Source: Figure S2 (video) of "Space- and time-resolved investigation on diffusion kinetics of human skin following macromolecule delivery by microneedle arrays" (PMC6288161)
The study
The authors press a Nanopatch (a silicon microneedle array, 10,000 projections per square cm, each about 250 µm long) coated with rhodamine-labelled dextran of 70, 500 or 2000 kDa into excised human abdominal skin for 2 min, remove it, and follow the dye by multiphoton microscopy.

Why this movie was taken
It is one of four videos showing a representative stack with all depths and time points. It is a single-panel 3D reconstruction in a tilted bounding box. Only green is visible, probably tissue autofluorescence (410–485 nm), the channel used to measure puncture-hole aperture; no rhodamine colour is seen. The dextran size and exact depth range are not stated. Stacks were generally 500 × 500 µm with 5 µm depth steps, taken about every 2 min for 30 min, starting about 5 min after patching. The printed clock (seconds) seems to count time points, not real time.
Question the movie was probably meant to answer: what does the patched skin look like in three dimensions, and do the puncture holes or surrounding tissue change during imaging?

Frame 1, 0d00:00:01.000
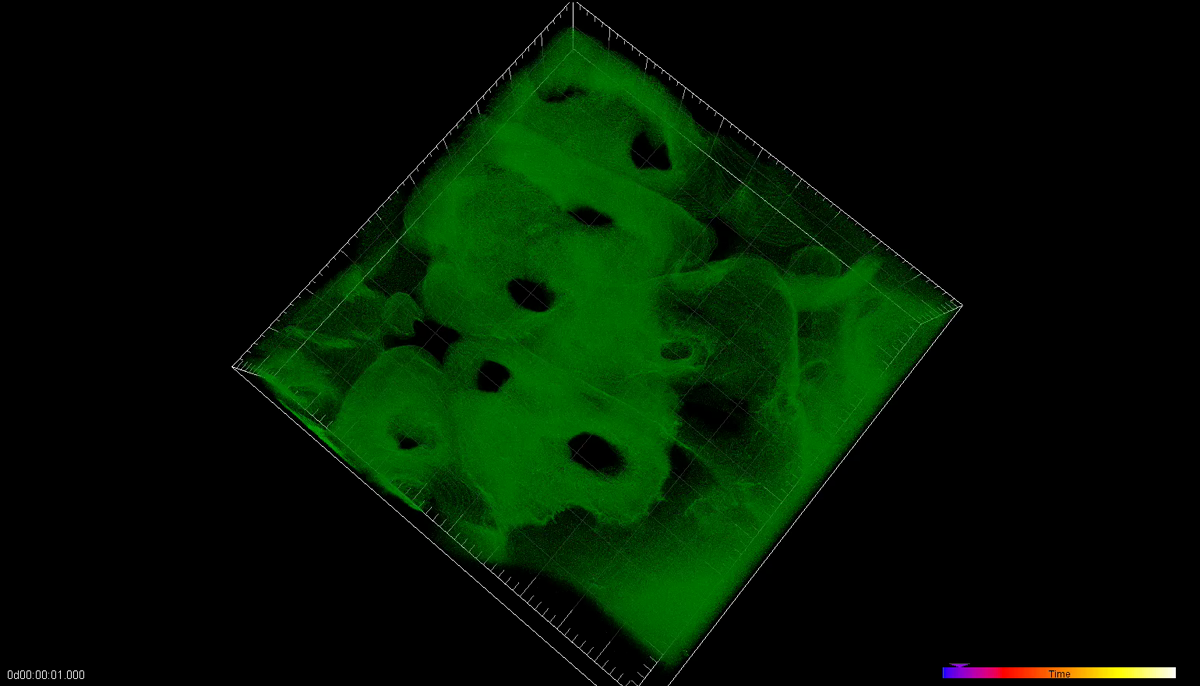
This is excised human abdominal skin shortly after a microneedle array was pressed in and withdrawn. Its outer barrier, the stratum corneum, is a sheet of dead, keratin-filled corneocytes sealed by lipid, which normally keeps large molecules such as dextran out. Beneath it lie the living keratinocytes of the epidermis, then the collagen- and elastin-rich dermis. The signal is probably autofluorescence, with keratin likely dominating near the surface and NAD(P)H contributing in living cells.

The projections have breached that barrier: about seven clear openings, plus a few partial ones, interrupt the tissue, and the bounding grid shows through several, so little fluorescent tissue remains along those paths. The openings range from round to slit-like, which suggests that local tension and partial elastic recoil shaped each wound after withdrawal. Several sit in broad, raised plateaus divided by dim furrows, probably the skin's natural relief, perhaps deepened by pressing. One small opening beside a furrow has a distinct rim, possibly tissue displaced by the projection.

The experiment asks whether these channels close while dextran spreads. With no circulation, closure would depend mainly on passive viscoelastic recoil and changes in hydration. Dextran itself is not visible here, so this frame shows the route of delivery, not the cargo.

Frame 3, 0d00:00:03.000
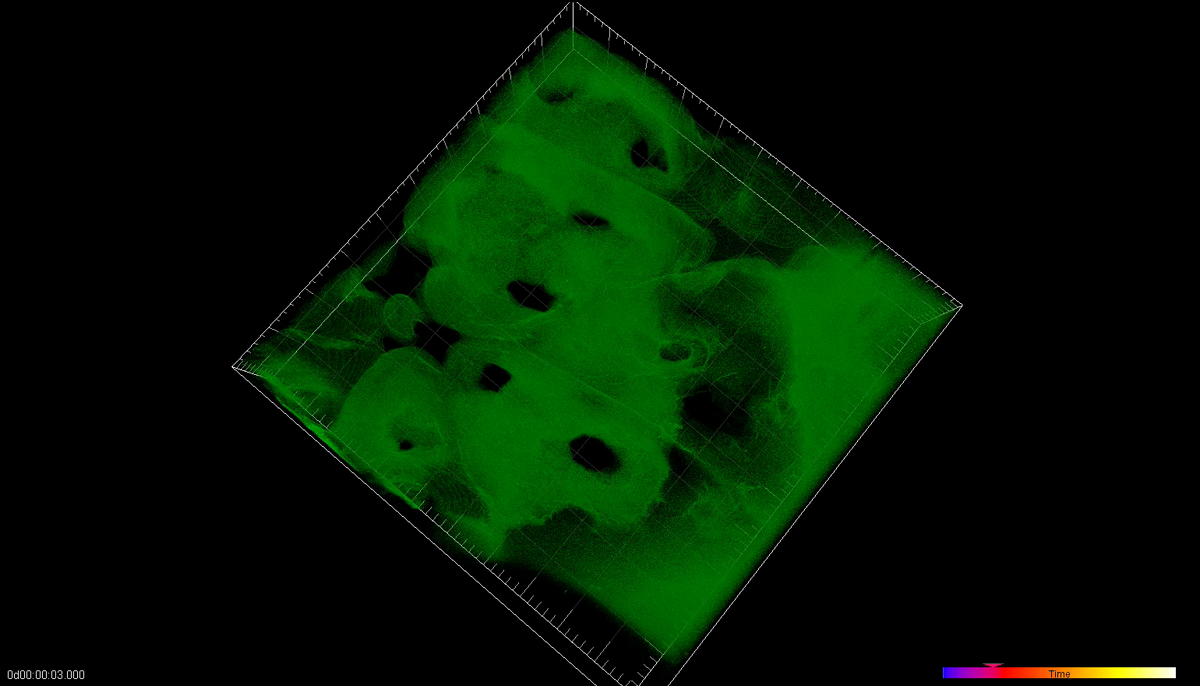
The skin is still settling after the patch was removed, and unevenly. Over two time points, probably about four minutes, the hollows and ridges along one flank give way to a broad, nearly continuous fluorescent sheet. Most of this happens in the first step, and a rounded feature at its edge is covered by the second. New tissue growth could not do this so quickly. The compressed epidermis and dermis are probably rebounding as collagen and elastin relax and water redistributes, lifting tissue into the imaged depth range. On the opposite flank a dark gap opens, so tilting of the sample could also contribute, and fluorescent fluid pooling in the hollows cannot be excluded.

Every clear puncture narrows, at different rates: the angular opening and the neighbouring slit lose nearly 40% of their visible area, while the central opening and the large ones beyond the furrow lose about 15% and keep their shape. This suggests a recoil shared by the whole field with local tension setting its speed, although a shift in depth or tilt could also alter apparent aperture. The channels remain open.

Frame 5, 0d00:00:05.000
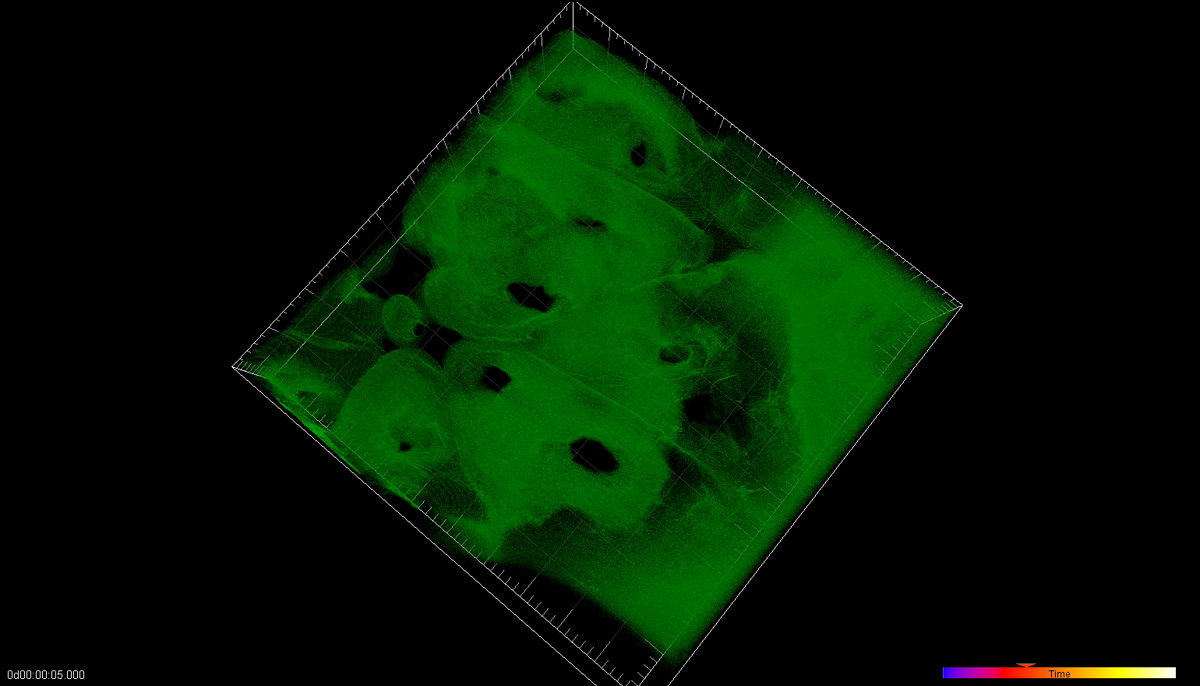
The skin keeps settling, more gradually than before, and its punctures are closing at different rates. The angular opening loses its pointed side lobe over the first step, then shrinks to a small oval. The neighbouring slit thins until, along this oblique line of sight, fluorescent tissue almost bridges it. Both lose more than half their visible area, while the central and large far-plateau openings lose little more than a tenth. A shared depth shift could narrow all of them, but the unequal rates suggest that local recoil or tilting adds to it. A narrow corner or slit has little distance to close, so slight relaxation of collagen, elastin and hydrated epidermis could bring its walls together. Keratinocyte migration is unlikely to explain this: suction-blister wounds in cultured human skin took about four to six days to be covered (PMC6959339).

The fluorescent sheet also spreads along its flank into the neighbouring hollow, and the dark pit near the rimmed puncture partly fills. Both fit slow rebound of compressed tissue, but fluid seeping into low areas remains possible. Apparent closure of the slit does not show that its barrier has resealed.

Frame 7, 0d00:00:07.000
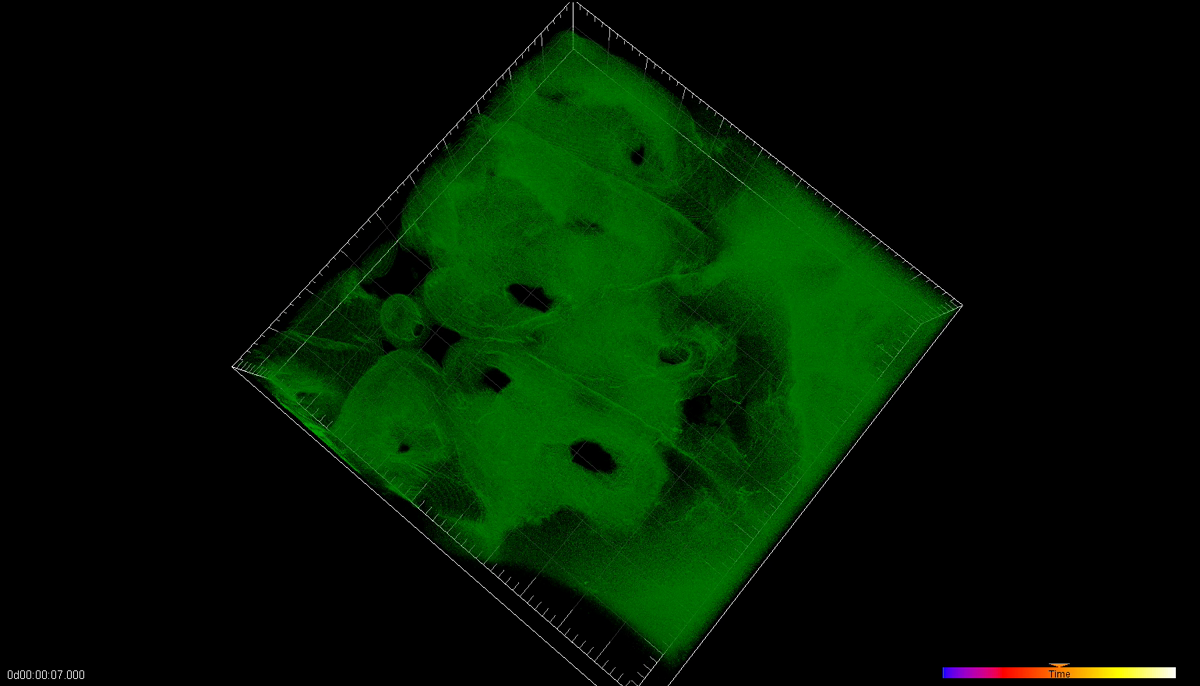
The skin is still settling slowly, and the slit-like puncture seems nearly closed from this oblique angle: its dark core breaks up over the two steps, leaving only a dim depression. A companion view of the same skin from directly above still shows it at this stage as a dark cleft, about 10 µm wide. The walls are therefore approaching, but overlying tissue probably hides part of the gap here. The formerly angular opening loses about a third of its remaining area, and the central and large far-plateau channels lose another tenth each. All are narrowing, as expected if passive recoil acts across the tissue and small wounds simply have less distance to close.

The fluorescent sheet also advances into the furrow at the plateau's end, filling its dark pocket and blurring the nearby ridge. The plateau and punctures scarcely shift sideways, so the tissue is not being dragged across the field. In the companion rhodamine view, dextran signal recedes from this flank over the same steps. Seeping dye-laden fluid should have added signal there, so tissue rising into the imaged depths, perhaps carrying its dye-coated surface out of them, looks more likely, although clear fluid or outward diffusion of dye is not excluded.

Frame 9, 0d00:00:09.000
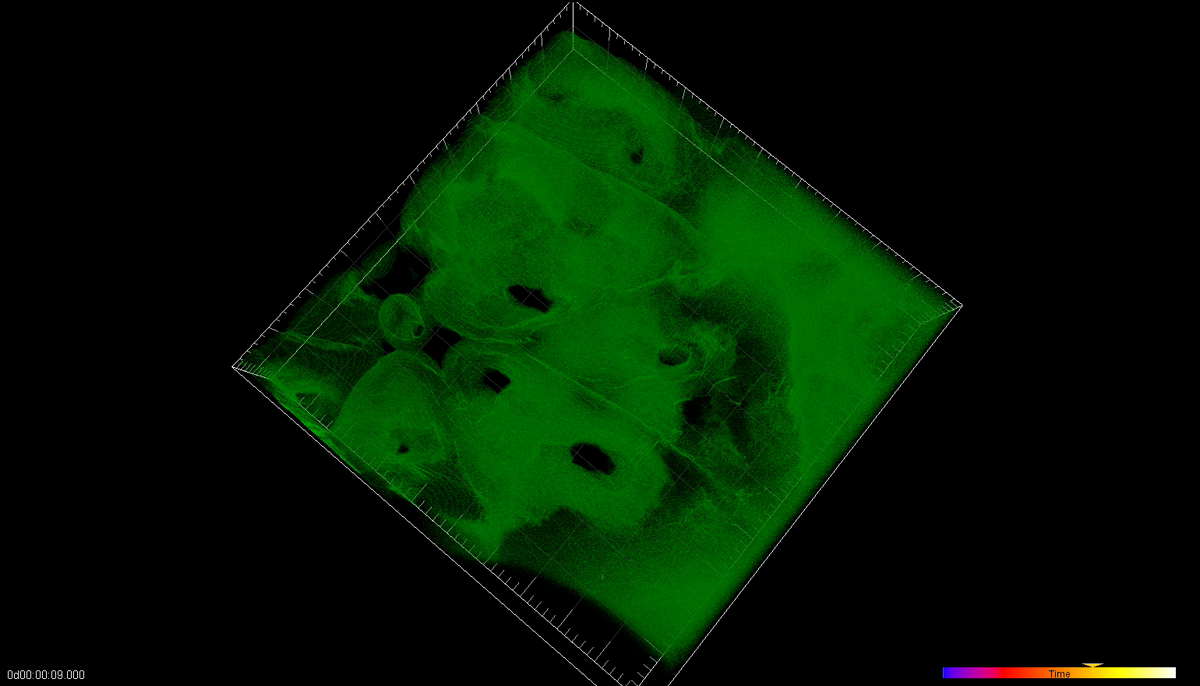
The skin is still relaxing, and all the channels continue to narrow. The formerly angular puncture loses about half its visible area and becomes a small, dim pit, with fluorescent tissue now encroaching on its dark core. The slit has no distinct opening along this line of sight, only a faint depression, though a view of the same skin from directly above still shows a thin dark cleft, probably because its walls slope. The central, far-plateau and across-furrow channels lose roughly another tenth each, so about four more minutes of probable recoil have narrowed the widest breaches without closing them. Their spacing hardly changes, which argues against large overall contraction; each wound is closing its own gap, although a shared shift in imaged depth could contribute.

A broad dim patch stands out in the plateau beside the slit. The surface there may be rising or sinking relative to the imaged depths, which would fit uneven rebound, but loss of fluorophore cannot be excluded. The smooth sheet edges farther along the furrow and meets the plateau's end, continuing its slow spread over the settling flank.

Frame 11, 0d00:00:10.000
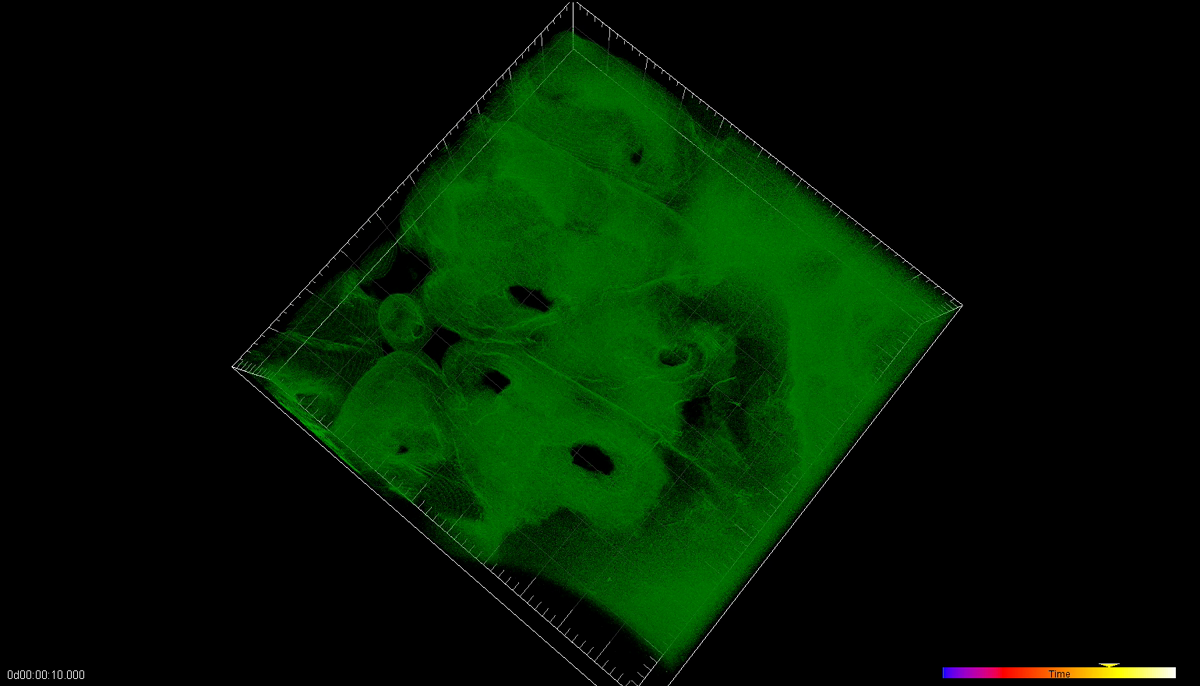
The skin changes little over this single time point, probably about two minutes, but its punctures are still closing slowly. The central and far-plateau channels lose only about 3% of their visible area and the formerly angular puncture remains a small pit. From directly above, however, the central channel, the slit and another opening at the far end of the row continue to narrow. Recoil has therefore not stopped, and one short step cannot show whether it is reaching equilibrium. Slow creep of the hydrated collagen and elastin network is the likely driver. Torn or lastingly deformed tissue may help hold the widest openings apart, which passive recoil could not repair.

The remaining change is mostly local. The bright fold where the plateau meets the smooth fluorescent sheet softens further, while the hollow around the rimmed puncture stays dark but its deepest pit keeps shrinking. Gradual filling from the pit inward fits rising tissue, although a ridge or surface tension could also hold fluid back. The dim patch beside the slit persists without clearly growing, giving no sign of progressive fluorophore loss there.

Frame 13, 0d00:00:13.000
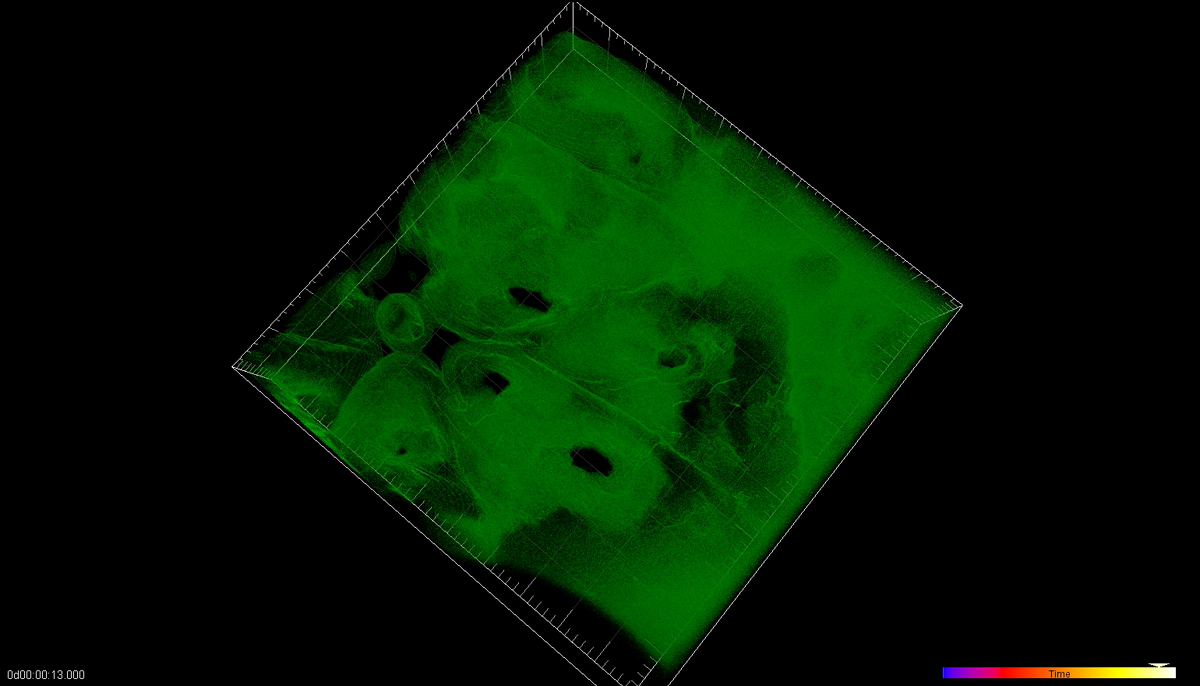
The skin is still changing along its settling flank: the formerly angular puncture loses most of its dark core over three time points, probably about six minutes, leaving a faint spot. Slow creep or rising fluorescent material is still closing or covering this channel. The nearby ridge softens too, so a layer spreading over the puncture may explain its loss as well as its walls meeting, and the channel could persist below.

The central and large far-plateau channels each lose about 12% of their visible area while their spacing stays nearly constant, so wide wounds are also still narrowing without large contraction of the whole tissue. The hollow around the rimmed puncture stays dark, so the sheet has not flooded it. A narrow dim strip deepens along the straight fold bordering the far plateau, probably a shallow groove as tissue there sinks or the fold relaxes, though a small depth shift could look similar.

Within the smooth sheet, a rounded dim patch grows broader and more distinct. It may mark a buried puncture or a surface dip emerging as the sheet settles; uniform photobleaching would not produce so local a spot.

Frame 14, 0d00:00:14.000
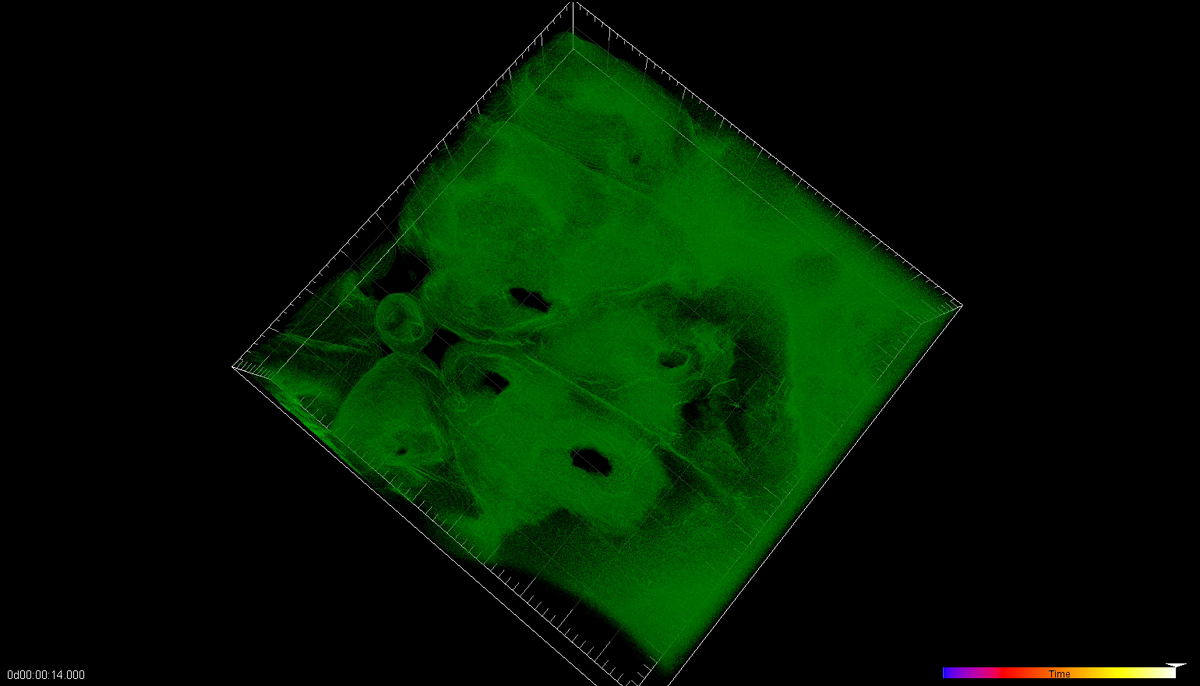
The skin changes little over this last time point, probably about two minutes. The central and far-plateau channels narrow by about 3 to 4% and keep their open cores, as does the smaller opening across the furrow from the central one, so recoil over roughly half an hour has not closed the wider breaches. The formerly angular puncture loses the last of its dark core but stays recognisable as a faint spot, and the ridge beside it softens only slightly.

The narrow dim strip along the straight fold bordering the far plateau is unchanged. Together with the small further loss of aperture, this suggests that creep continues slowly in the wounds without reshaping the surrounding relief over so short a step.

The rimmed puncture and its dark hollow persist, and the rounded dim patch in the smooth sheet stays in place, consistent with a fixed dip or buried wound. Overall, small punctures lost their visible openings while wide ones narrowed but remained, and this signal cannot show whether the closed ones still admit dextran.

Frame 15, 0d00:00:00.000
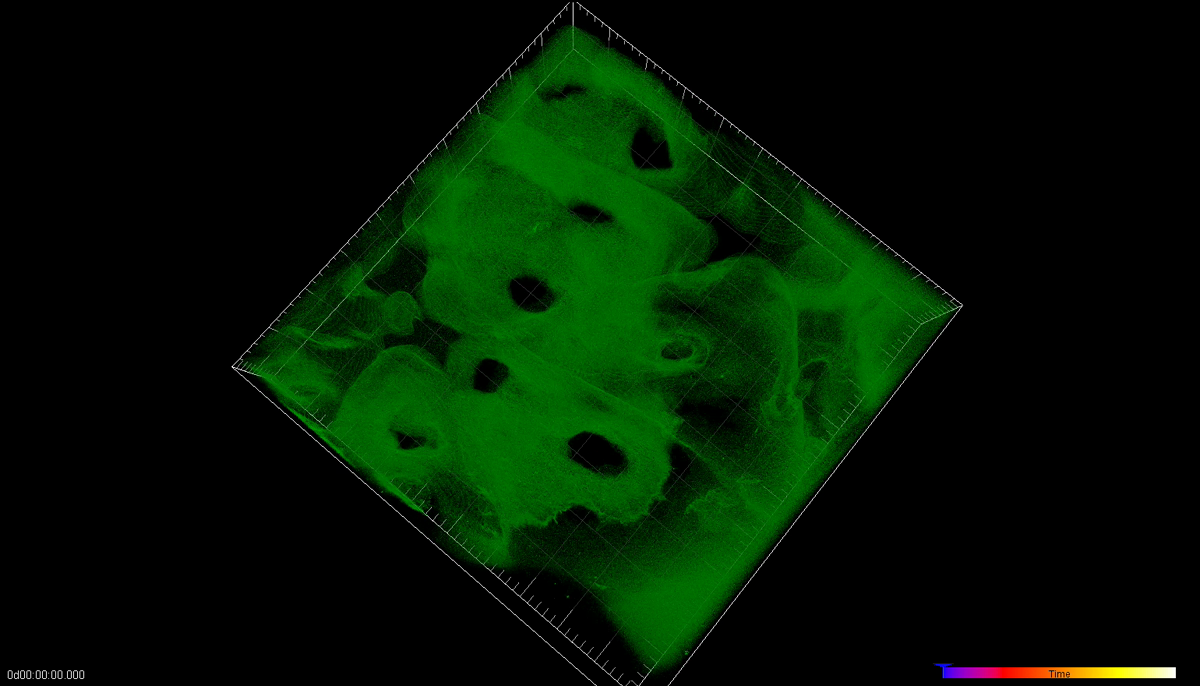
The skin has not reopened: the clock has returned to zero, so this is the series' first time point, and the comparison with the last shows the total change over roughly half an hour. At the start, the angular and slit-like channels are wide open and a deep hollow indents the end of their plateau; by the end, these channels have nearly vanished from this view and the hollow is covered.

The wide channels narrowed too. The central one goes from round to a flattened oval and loses about half its visible area, the far-plateau channel loses slightly more than half, and the one across the furrow about 40%. Their closure was slow and partial.

Narrowing of nearly every puncture points to tissue-wide viscoelastic recoil, probably with swelling or drying, plus faster local closure on the settling flank. It also makes a shared depth shift harder to dismiss. The same skin seen from directly above shows the punctures narrowing as well, most of them more across than along their length, so the tilted view alone does not create the effect. Fine creases beside the central channel by the end suggest that the surface buckled as tissue relaxed.

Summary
Intact stratum corneum blocks large dextrans; the Nanopatch bypasses it by punching channels through this dead keratin layer. In excised skin without blood flow, closure should depend mainly on passive recoil of compressed epidermis and dermis, plus changes in water content.

At clock 0–1 (probably 5–7 min after patching), wide angular, slit-like and rounded channels pierce ridged plateaus. By clock 5, a smooth fluorescent sheet has replaced the relief along one flank, the angular channel has shrunk and the slit is almost bridged in this oblique view. By clock 9 the slit has no distinct opening here, although a companion view from directly above still shows a thin cleft, and by 13 the angular channel is a faint spot. The wide channels narrow steadily from the start: by clock 14, roughly half an hour into imaging, the central and far-plateau ones have lost about half their visible area and the one across the furrow about 40%, but all stay open.

The speed suggests viscoelastic rebound instead of keratinocyte repair, which took days in cultured human skin wounds (PMC6959339). The companion rhodamine view shows dextran signal receding from the flank where the sheet spreads, which favours rising tissue over seeping dye-laden fluid. Tilting or a depth shift may contribute.

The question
The movie answers this partly. Clock 0 and 1 clearly show patched skin in three dimensions: raised plateaus, furrows and open punctures of varied shape. Comparing clock 0, 5, 9 and 13 shows that both holes and surroundings change. The slit and angular holes lose their visible openings, wider ones narrow but persist, and one flank becomes covered while dark gaps open on the other by clock 2, then slowly shrink.

The cause and true extent of closure remain unclear. Opposite changes on the two flanks could mean tilting, depth is not stated, and the companion movies show this same site, so there is no unpatched control. Dextran is absent from this view and its companion display is saturated, so neither shows whether closed-looking channels still conduct it. In excised pig skin, microneedle indentations were shallower at 4 h and almost resealed at 24 h, with slight discontinuities left (PMC7075281), so complete sealing here within half an hour should not be assumed.

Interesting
First, the central channel and the one across the furrow flatten along similar directions between clock 0 and 13. From directly above, the central, slit-like, across-furrow and far-plateau openings are elongated within about 25° of one another by clock 9 and have narrowed more than they shortened. Skin tension, perhaps from aligned collagen, could cause directional closure. My confidence is moderate, since the direct view makes tilt a weaker explanation but a depth shift remains possible. Second-harmonic imaging of collagen, with the sample rotated between runs, would test this.

Second, the rimmed opening stays visible while curved folds develop beside it by clock 5–13. It lies roughly 140–170 µm from its nearest large neighbours, compared with about 95–110 µm between openings in the main row, so it might be a sweat pore or other skin appendage instead of a puncture, or a wound with displaced stratum corneum. My confidence is low, because the large far-plateau puncture is also spaced more widely than the row. Imaging the same site before patching and sectioning it afterward would distinguish these.

Third, a rounded body at the furrow junction stands out once dark gaps open around it by clock 2, then gains a sharper circular rim and a dimmer centre by clock 9–13. It could be a loosened corneocyte flake, a small skin fold or an appendage. I am confident in the change but not the identity. Optical sections, keratin staining and unpatched controls would help.

